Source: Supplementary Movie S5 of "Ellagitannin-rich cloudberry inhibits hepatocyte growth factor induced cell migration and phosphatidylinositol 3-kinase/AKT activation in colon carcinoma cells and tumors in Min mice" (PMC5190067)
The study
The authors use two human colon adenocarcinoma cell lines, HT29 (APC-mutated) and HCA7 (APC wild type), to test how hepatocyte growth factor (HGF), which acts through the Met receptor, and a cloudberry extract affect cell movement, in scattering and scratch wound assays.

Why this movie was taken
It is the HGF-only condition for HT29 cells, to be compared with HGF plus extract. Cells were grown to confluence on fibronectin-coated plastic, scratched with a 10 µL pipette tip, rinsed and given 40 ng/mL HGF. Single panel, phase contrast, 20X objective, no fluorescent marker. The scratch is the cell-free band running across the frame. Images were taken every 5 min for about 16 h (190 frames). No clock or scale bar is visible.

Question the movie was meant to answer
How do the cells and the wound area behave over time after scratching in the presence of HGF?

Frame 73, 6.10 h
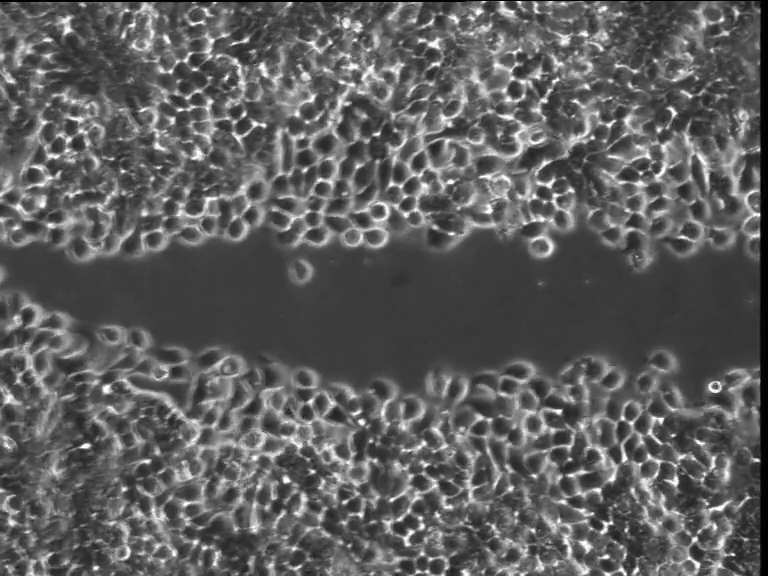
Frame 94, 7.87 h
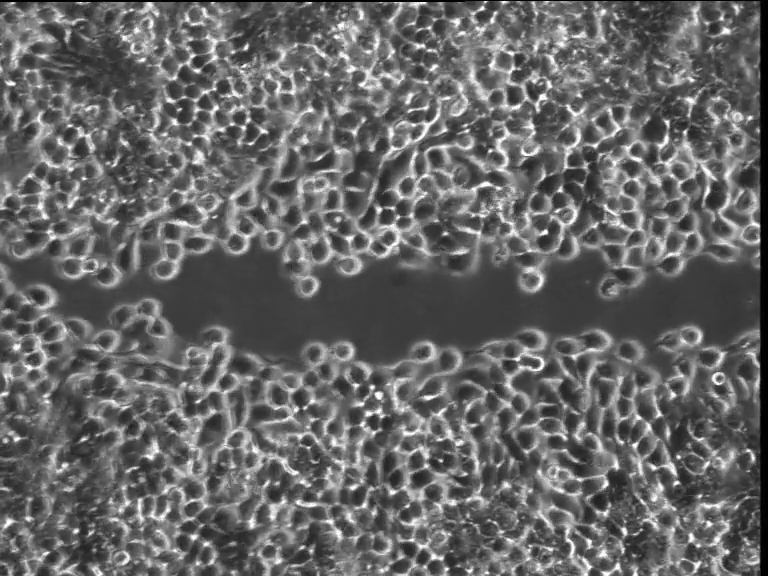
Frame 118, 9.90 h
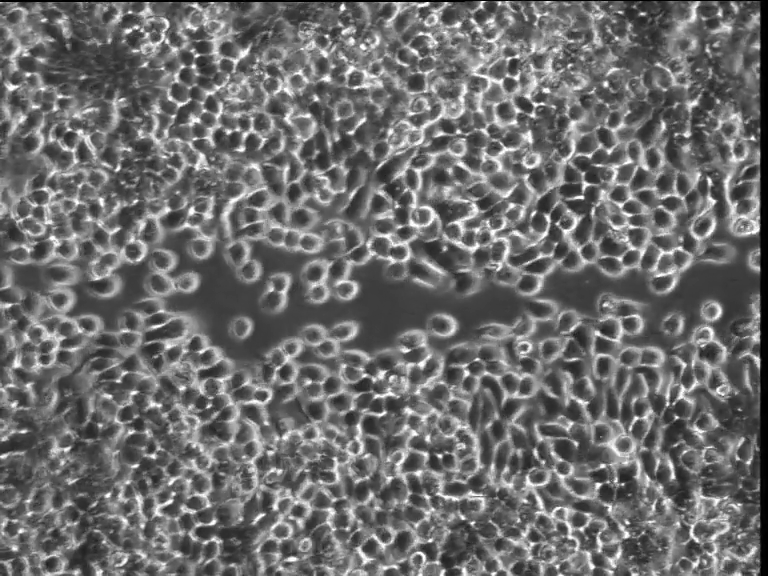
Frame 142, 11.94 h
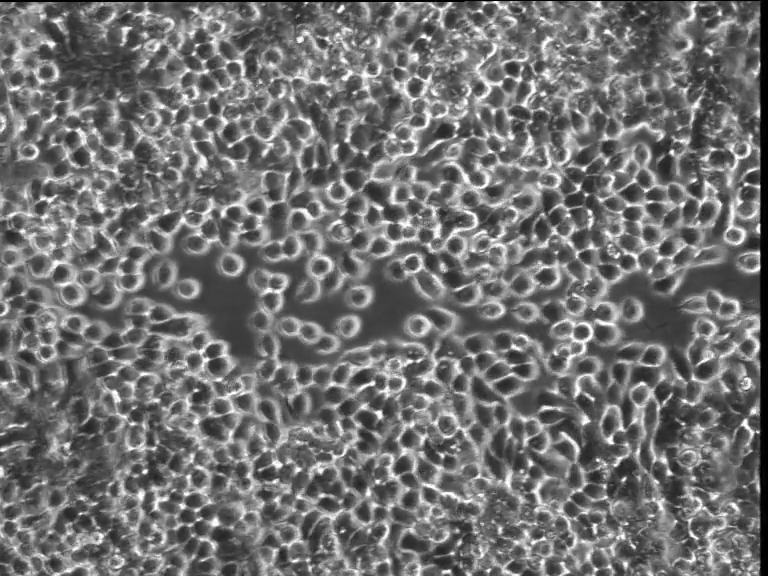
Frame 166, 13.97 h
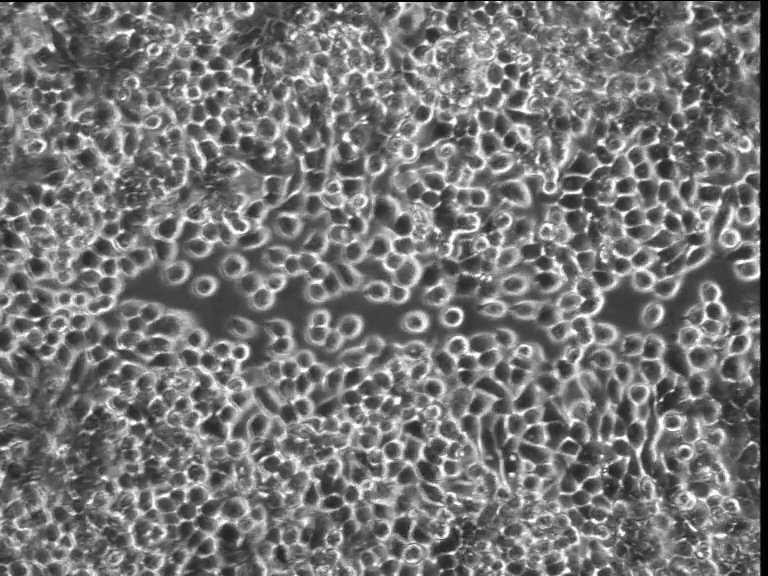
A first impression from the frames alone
Dense star-shaped foci stay in place while the sheet around them loosens. Cells in a dark patch of the upper sheet look thin, tightly packed and radially arranged. The patch is clear by about 4.6 h, hinted at earlier, and stays in nearly the same place until 16 h while surrounding cells become separately outlined. A comparable patch becomes clear in the lower sheet, and others appear along the far upper border after about 12 h. The notes do not explain them. They could be crowded colony centres that resist decompression, multilayered mounds, fluid-lifted domes, or aster-like orientation defects where cells converge. Their persistence suggests that loosening is not uniform even though HGF is in the medium everywhere, and they may anchor the sheet and limit how far back motion spreads.

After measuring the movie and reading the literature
One star-shaped cell patch loosens last
In a wounded colon-cancer cell sheet given growth factor, one star-shaped patch, already there at the start, stayed in place and kept a more compact look than the cells around it for most of the film, but it too loosened partly and shrank by the end.

What could not be tested comes first. One phase-contrast plane gives no cell height, nuclei were not labelled, and there is no HGF-free movie. Crowding, layering and any role of HGF are inferences.

A confluent sheet of HT29 colon cancer cells, scratched and given HGF, changes from blurred, closely joined cells to separately outlined ones over several hours. The first reader saw star-shaped patches that seemed to escape this. One of the two patches measured in this movie is a clear star.

In the upper sheet, left side, thin cells point to a common centre. A map of radial order over the whole sheet peaks there, above all 200 surrogates (0.127 against 0.119 at most). The order is already there at frame 1. So 4-5 h is not the birth of a focus: the sheet around it loosens and leaves it visible. Low-contrast area falls from 64% of the upper strip to about 6%, while the patch holds its place and shrinks about fivefold between frames 73 and 181.

The patch is late, not exempt. Its own contrast more than doubled by frame 61, stayed level until about frame 136 and then rose, and its radial order faded by 181.

Over the whole movie, tissue spreads outward from all comparison points in the upper sheet but not from this focus (-0.013 against a median of +0.057 px/frame). The middle third of the movie is ordinary, and a coarser sampling was mixed. Cells inside move at least as fast as elsewhere. The flow deficit is seen in 1 of 3 patches: not in the lower patch, not in the cloudberry movie.

The lower patch becomes low in contrast after the start and has only intermittent radial order. The far-border patches exist by frames 51-70 and show no clear star. A star occurs in the other HT29 scratch movie (S7), where its compact look is lost by frame 151. Neither HCA7 movie passes the test, with different image quality.

Best explanation, about 60%: a crowded, possibly thickened place that existed before and loosens late. An active aster is possible but the focus shrinks. The anchor idea is not supported.

The source paper shows wound area and edge behaviour only. The nearest opened paper, on HGF in MDCK islands, already describes loosening of a crowded pack with an early lagging core. What is left is one strong case of a fixed radial focus in a wounded HT29 sheet.

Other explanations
1) Multilayered mound or thickened spot: compatible with the best explanation. For: blurred interior, bright round cells beside it. Untested without z data. About 45% that some layering is present (not exclusive).
2) Aster-like defect actively drawing cells in. For: radial order is real; ring flow -0.029 (120-150) and -0.068 (150-180), 4-5th percentile. Against: coarse sampling gave positive flow late, the focus shrinks, no inflow at S7. About 15% as a cause.
3) Fluid-lifted dome. Against: no smooth bulge or sudden collapse seen. About 10%.
4) Focus, meniscus, vignetting or dirt alone. Against: it would not make radial cell shapes; cells nearby are sharp. Local height could still lower contrast. About 5% for the upper focus, 30% for the far-border patches.
5) Chance alignment picked by eye. Against: 0 of 200 surrogates reached it, though surrogates remove all local structure. About 5%.
6) Mechanical anchor. Not supported: edge in front advanced 53-65 px by frame 91, other columns 67-110 px, but the edge began notched and the wound closes first at this side.

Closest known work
Nearest: PMC5379206 (opened at passages): HGF on confluent MDCK islands speeds cells, lowers and evens out tension and loosens the initially crowded pack; the central core is an exception to outward motion at about 2 h. Same: HGF, loosening of a crowded pack, lagging core. Left as new here: a fixed radial focus, off-centre in a wounded HT29 sheet, lagging for many hours (1 strong case).
PMC3435317 (opened at passages): HGF wound healing in DA3 cells; cells far from the wound enlarge late. Same: texture and size change far from the wound. Differs: averaged by distance; no fixed foci in the passages read.
PMC13768340 (opened at passages): stratification from dispersed nuclei, defects as possible preferred sites. Differs: nuclei expand, this focus shrinks; no HGF.
PMC10372565 (abstract opening only): imposed +1 defects and density variation in fibroblasts on a patterned substrate.
PMC7612693 (integer defects): not available.
Searches on rosettes, HT29 heterogeneity and persistent clusters returned no report of this case; the search covers open titles and abstracts only.

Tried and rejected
Single-frame scores with a small annulus (8-45 px) were dominated by wound edges and did not single out the focus; time averaging and a wider annulus did. Immobile cells: rejected. Full resistance to loosening: rejected, contrast in the focus more than doubled by frame 61. Onset at 4.6 h and late appearance of border patches: rejected. Coarse flow sampling was mixed, so flow was redone on all frame pairs with calibration; the whole-movie deficit held, the mid-movie blocks were ordinary. Flow deficit in the lower patch and S7: not found. Anchor: inconclusive. The last 8 frame differences are erratic (up to 15.2 against about 8), so frames after 184-187 were left out of flow. Density was not counted.

